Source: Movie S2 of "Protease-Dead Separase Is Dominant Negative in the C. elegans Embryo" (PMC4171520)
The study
Separase is a protease that cleaves cohesin when chromosomes separate, and it has other roles in cell division. The authors made transgenic worms expressing GFP-tagged separase with an inactivated protease site, and compared them with worms expressing GFP-tagged wild-type separase.

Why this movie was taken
It is the wild-type reference for a matching movie of the protease-dead form. It shows a newly fertilised embryo during meiosis I, expressing wild-type SEP-1::GFP (green, separase) and H2B::mCherry (red, histone, marks chromosomes). According to the methods, meiotic embryos were filmed inside the uterus of young adult worms immobilised with levamisole, by spinning disc confocal with a 60x objective. It is a single two-colour panel: a maximum projection of selected 1 µm z slices. One image every 20 s; 29 frames, so about 9 min. No clock or scale bar is visible in the two frames checked, and the embryo's orientation is not stated.

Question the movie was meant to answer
Where is wild-type separase in the embryo during meiosis I, relative to the chromosomes and the embryo surface, and does its distribution change over time?

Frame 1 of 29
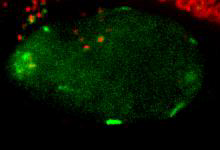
This is a newly fertilised embryo completing meiosis I in its mother's uterus. Its maternal chromosomes sit on a small acentrosomal spindle near one end, which is usually the future anterior. In other work, securin starts to decline about three minutes before anaphase I and falls fast at anaphase onset, when separase reaches the cohesin between homologues (PMC10760073); one set then goes into a polar body. Separase also moves to cortical granules, whose exocytosis helps build the eggshell. The movie tests when wild-type SEP-1::GFP occupies each site, as the reference for the protease-dead form.

For now, separase is concentrated around the meiotic chromosomes, in uneven clumps that partly overlap a small H2B signal, over a fainter cytoplasmic pool. I see no two separated chromosome sets, so the embryo is probably in prometaphase or metaphase I, though the projection blurs the spindle's arrangement. Separase also forms a few discrete, elongated patches along the surface. These are probably the cortical linear elements, kinetochore-protein filaments that hold separase before anaphase in other work (PMC10760073), rather than a field of small granules. At the opposite end, a dim separase patch has a very faint H2B spot beside it; this could be the sperm contribution, still unproven. Puncta carrying both signals away from the spindle are probably autofluorescent maternal gut granules.

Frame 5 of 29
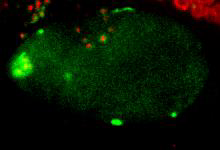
The meiotic chromosomes and their separase are coming more fully into view, with no sign that anaphase I has begun. Over about 80 s, loose separase clumps brighten and merge into a compact mass enclosing several H2B spots. Separase and H2B both rise, each by roughly 1.6 to 1.7 times, so separase per chromosome has not clearly increased and fresh loading is not shown; the spindle moving into the imaged slices could explain most of the change. In other work, separase coats chromosomes in cup-like kinetochore domains before anaphase (PMC10760073), which would fit a separase coat around each H2B spot. The H2B spots are probably bivalents, not separated sets. One separase crescent beside them carries little or no H2B, and merges with the mass as a bump by this frame. It may be a linear element close to the spindle.

At the cortex, individual separase structures change differently: two elongated ones become shorter and rounder, another fades, and one becomes a longer line. A short rod inside the embryo's outline blurs, sharpens again and then looks rounder. This fits mobile filaments turning or moving through the slices, though shortening or disassembly is possible. No field of cortical granules has appeared, so relocation there is not yet visible. At the opposite end, the H2B spot beside the dim separase patch is clearest after 20 s, which strengthens a sperm origin; both then fade, probably by leaving the slices.

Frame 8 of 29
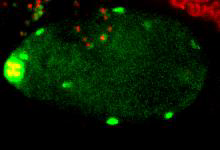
The bivalents are probably being gathered and aligned on a spindle that is compacting, and perhaps rotating, against the cortex just before anaphase I. Over about 60 s, the scattered H2B spots become a brighter, more orderly block, while the whole mass moves outward until it abuts the tip of the embryo. About half of that outward move is the tip itself shifting. In other work, the anaphase-promoting complex makes the spindle shorten, rotate and move close to the cortex at this stage (PMC10760073); kinesin-1 acts earlier and indirectly, by packing yolk granules inward as the spindle moves out (PMC12475937). The spindle axis is not labelled, so rotation is a guess. H2B in the block rises about threefold, too fast for new histone, so bivalents must also be overlapping or entering the slices. They could form a plate seen obliquely; I see no clear separation of homologues.

Separase now forms a rounded envelope extending well beyond H2B, suggesting that it occupies the surrounding spindle region as well as chromosomes, though saturation may widen it. In other work it enriches at the spindle poles about 30 s before anaphase I (PMC10760073). The separase body without H2B, at first a bump on this mass, becomes distinct beside it again and resembles the other filament-like structures.

Those structures persist as rods: one long line shortens, a dot lengthens, and faint patches appear farther along the embryo. Separase has not visibly moved to cortical granules, consistent with a pre-anaphase stage.

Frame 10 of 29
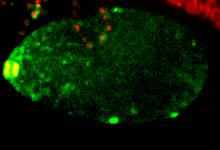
The embryo has entered anaphase I: homologues are separating into two parallel H2B plates, one against the cortex and one inside. The outer set is positioned to enter the first polar body. Separase still overlaps both plates and fills the narrow gap between them, while its broad envelope has shrunk. The earlier block was probably already a side-on plate, since it hinted at these two columns.

At the same time, separase redistributes within about 40 s. The rod beside the spindle first spreads into a haze along the nearby cortex; then many small puncta appear across the spindle-side part of the embryo. Another nearby rod disappears and the interior one becomes a diffuse patch, while rods farther away largely persist. This suggests that filaments disassemble and separase loads onto cortical granules, spreading from the spindle end. APC/C-driven securin loss could link both events, but the front's trigger is a guess. Granule exocytosis is not yet visible.

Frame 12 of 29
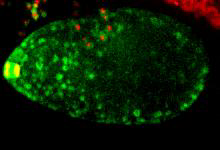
Separase loading onto cortical granules has now reached the whole embryo. The rods that persisted away from the spindle vanish within about 20 s, and rounded puncta line the cortex there, including the opposite end. The delay supports a wave from the spindle side, although sparse puncta over the middle may only mean that the slices miss the cortex there. Near the spindle, haze and fine specks resolve into larger, rounder bodies, a few with dim centres, suggesting separase coats granules or enters them unevenly. The interior patch briefly condenses and then disperses. Rods probably release separase for granules, but a supply from the cytoplasm is also possible.

Meanwhile, anaphase I continues: the inner H2B plate moves inward while the outer one stays at the cortex. Separase remains on both and now clearly fills the widening gap, probably on central-spindle microtubules. The granules persist, with no obvious wave of exocytosis yet.

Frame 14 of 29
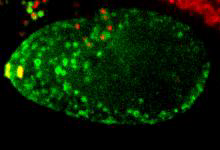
Anaphase I is advancing, and separase is now leaving the space between the homologues. The inner H2B plate keeps moving away from the cortical plate, while separase between them stays bright for the first 20 s and then drops sharply in the next 20 s. The gap widens too modestly over that step for stretching alone to explain the loss, and separase still overlaps both plates, so a focal shift alone is also unlikely. Separase is probably being released from, or degraded on, the central spindle as its microtubules reorganise. The outer plate sits at the very tip, positioned for extrusion, but no polar body has pinched off.

At the cortex, separase is consolidating on fewer, more distinct granules, some with clear dim centres, as many fine specks fade. Granule fusion or continued loading could do this. Nearest the spindle, some granules blur into haze, which might be early exocytosis or movement out of the slices; most granules elsewhere, including at the opposite end, persist, so no exocytic wave is evident.

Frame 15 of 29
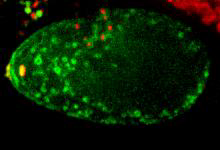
Cortical granule exocytosis is probably beginning around the meiotic spindle, along with first polar body extrusion. Within 20 s, the patchy separase along the cortex on either side of the outer homologues gives way to a smooth, bright arc that passes beneath them. Granules fusing with the plasma membrane could spread separase along the surface, which supports the earlier hint of exocytosis there. Separase recruited to the membrane that will close off the polar body is another possibility.

The outer H2B plate now protrudes beyond this arc and looks fainter, while the inner plate moves slightly farther inward, so the homologues now lie on opposite sides of the cortex. I cannot see whether the membrane has sealed. Separase also drops relative to H2B on the inner plate, suggesting release from chromosomes after homologue separation.

Deeper granules keep separase, with dim centres now clearer in several, and those at the opposite end persist. Any exocytosis is therefore still local to the spindle end.

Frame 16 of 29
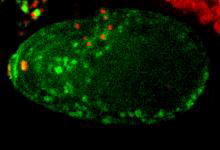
The cortical granules near the meiotic spindle are probably now fusing with the plasma membrane in numbers, which strengthens the case for exocytosis. Within 20 s, a large dim-centred granule and several neighbours lose their compact separase signal, leaving weak haze, while many granules farther from the spindle stay bright. Their near-simultaneous loss suggests cargo release, with separase spreading over the membrane or dispersing, though movement out of the slices could remove some. Granules also fade along one side of the opposite end but persist on the other, so a simple wave is not established.

First polar body formation is advancing too: the outer homologues sit in a shallow cap faintly outlined by separase, with the bright arc now running straighter beneath them. This favours separase on the membrane dividing polar body from embryo, but sealing is unproven. The homologue gap barely changes. Separase falls again relative to H2B on the inner plate, supporting its release from chromosomes.

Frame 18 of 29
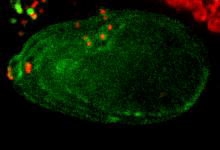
Cortical granule exocytosis has now swept through most of the embryo. Most separase granules around the spindle vanish within 20 s; a last dim-centred one there, and the remaining granules along the sides, mostly go in the next 20 s, leaving a few flattened remnants. At the opposite end, separate granules blend into a smooth rim, as expected if separase spreads along the plasma membrane after fusion. This order revives the idea of a wave from the spindle end, though an uneven one. Gut granules in the same region stay visible, so focal drift is an unlikely explanation. In other work, these granules deliver proteoglycans for the eggshell. The central haze could be released separase or surface signal in projection.

The first polar body now bulges out, its H2B at the far side, while the inner homologues move deeper. Separase at its base shortens into a bar, perhaps at a narrowing neck or spindle remnant; sealing remains unproven. The inner chromosomes retain little separase.

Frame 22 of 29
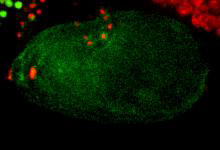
Cortical granule exocytosis is essentially complete, and separase is now disappearing from the cell surface. The last flattened remnants along one side shrink and vanish over about 40 s, and the smooth rim at the opposite end then dims, so spent separase probably disperses or is degraded; photobleaching may contribute. The central haze also spreads and evens out, leaving a diffuse cytoplasmic pool toward the spindle end.

At the polar body, the separase bar holds for about 20 to 40 s, then blurs and looks patchy, with one bright spot still at the base. It could mark a division site or spindle remnant; whether it is being dismantled or is tilting out of focus is unclear, and sealing still cannot be seen. Separase drops relative to H2B on the outer homologues, leaving a thin outline of the polar body. The retained chromosomes stay compact and move a little farther inward, with no sign of a second meiotic spindle.

Deep in the opposite half, a compact H2B spot shifts along the embryo while the gut granules stay still, and a faint separase haze appears beside it. The same pairing of spot and haze was seen at this end in the first frames. It is therefore probably sperm chromatin, although it fades in and out of the slices.

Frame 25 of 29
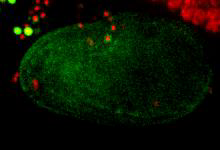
The embryo and its first polar body are now becoming separate. For about 20 s the outer homologues still sit in a bulge outlined by separase. Over the next 20 s that outline disappears and the spindle end becomes a smooth dome, leaving these homologues outside it. The dome rounds up more than the embryo's overall shift would explain, so the polar body has probably pinched off, although rotation could contribute and sealing cannot be seen.

The separase bar sharpens again just under the dome, then fades to a faint rim by this frame. This fits a division site or midbody remnant being cleared, though the final loss may be partly focal.

The retained chromosomes swing sideways by about half their distance from the polar body, while the polar body barely follows. The probable sperm chromatin in the opposite half shifts the same way and the embryo's outline hardly changes, so the embryo or its contents are probably rolling within the shell. The differing movement of the two maternal sets supports their separation.

The retained chromosomes lose their remaining separase overlap before their H2B also dims, so separase release is not just defocus. Most separase is now diffuse, still biased toward the spindle half. The separase haze beside the sperm-like spot fades.

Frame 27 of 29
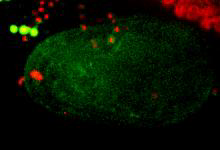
The embryo has finished using separase in meiosis I, and the chromosomes it kept are now being repositioned under the cortex. Over about 40 s they turn from a thin bar parallel to the surface into a thicker, oblique mass, moving closer to the cortex and swinging back sideways, so that most of their earlier displacement is reversed. The probable sperm chromatin in the opposite half shifts sideways the same way, while the polar body moves the other way with the nearby gut granules and the embryo's outline stays nearly fixed. Both ends moving together points to the embryo or its cytoplasm rolling about its long axis beneath the polar body, which fits separation. The change in the chromosomes' own angle could also include meiosis II spindle movement.

H2B brightens strongly, so its earlier dimming was probably focal or due to orientation, not chromatin loss; a roll would also change their depth. Separase overlap there rises only slightly, no clearer than the cytoplasmic pool, so reloading for meiosis II is not established. The surface rim fades further, leaving mainly diffuse separase biased toward the spindle half; no second spindle is evident.

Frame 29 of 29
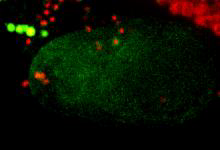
The embryo is probably beginning to prepare its retained chromosomes for meiosis II. Over 40 s their H2B mass first stretches into an oblique bar, then resolves into a larger block near the cortex and a smaller, dimmer spot deeper inside. This looks more like sister-chromatid pairs loosening and rearranging on a forming spindle than anaphase II, because the parts are unequal and not parallel; a change in viewing angle could contribute. Separase overlap rises on the block at each step, although the cytoplasm right around it is darker than the general pool. Reloading from the cytoplasm is therefore now plausible, though still early and weak compared with meiosis I.

The first polar body stays compact just outside the smooth dome. The chromosomes keep their position relative to it, so the earlier turning has paused; most movement is now shared with the gut granules. No separase granules return to the cortex, consistent with a single round of exocytosis tied to anaphase I. The suspected sperm spot persists, its identity still unproven.

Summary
Separase occupies successive sites that link homologue separation with surface remodelling. From 0 to about 2:20, separase was concentrated around the meiosis I chromosomes and on a few cortical rods, probably linear elements, while the spindle mass settled against the cortex. By 3:00 anaphase I had begun: separase covered both homologue sets and the gap between them, and puncta, probably cortical granules, appeared first near the spindle. By 3:40 the rods were gone and granules had reached the opposite end. Between about 4:00 and 5:40, separase left the gap and declined on the inner chromosomes, and most granules vanished, spindle end first, while smooth surface rims appeared. This is the expected signature of exocytosis, which in other work supplies eggshell material. The rim then dimmed. The first polar body bulged out and had probably pinched off by 8:00, as the retained chromosomes swung sideways and back beneath it. By 9:20 separase was mainly cytoplasmic, with weak, possible reloading on the retained chromosomes.

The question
Wild-type separase changes place in a clear order. It is around the chromosomes and on sparse cortical rods before anaphase (frame 1). It then occupies both homologue sets, the gap between them and nearby puncta at anaphase onset (frame 10), and granules throughout the cortex (frames 12–15). A smooth surface rim and a bar at the polar body base follow (frames 15–24), then mainly diffuse cytoplasm (frame 29). The movie answers the location and timing question clearly at this scale. It answers only partly which structures are involved: projection prevents exact placement on kinetochores, spindle or membrane, and no granule, membrane or microtubule marker confirms them. GFP intensity cannot show whether the same molecules move from site to site, nor whether protease activity drives any step.

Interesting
1. Separase reaches granules near the spindle before the opposite end, rods there are lost first (frames 8–12), and granule loss also starts there (frames 15–17). The matching protease-dead movie also shows puncta at the spindle end first. A spindle-derived signal could spread through the cytoplasm. I am moderately sure of the order and unsure of its cause; projection leaves gaps. Image the whole cortex faster, with the spindle displaced by kinesin-1 depletion.

2. Several granules have dim centres before they disappear (frames 12–18). Separase may coat the membrane or exclude a cargo core. I am fairly sure of the rings, not of their meaning. Use super-resolution or immuno-electron microscopy with cargo and membrane markers.

3. Diffuse separase is brighter in the spindle half, yet dim immediately around the retained chromosomes (frames 22–29). The bias is already about twofold before anaphase, so exocytosis does not create it, and the matching protease-dead embryo shows an almost even cytoplasm. Tilt or depth of this embryo is therefore a likely cause; local retention, organelle exclusion or slow mixing remain possible. Compare it with inert fluorescent protein in many embryos and measure mobility by photobleaching.

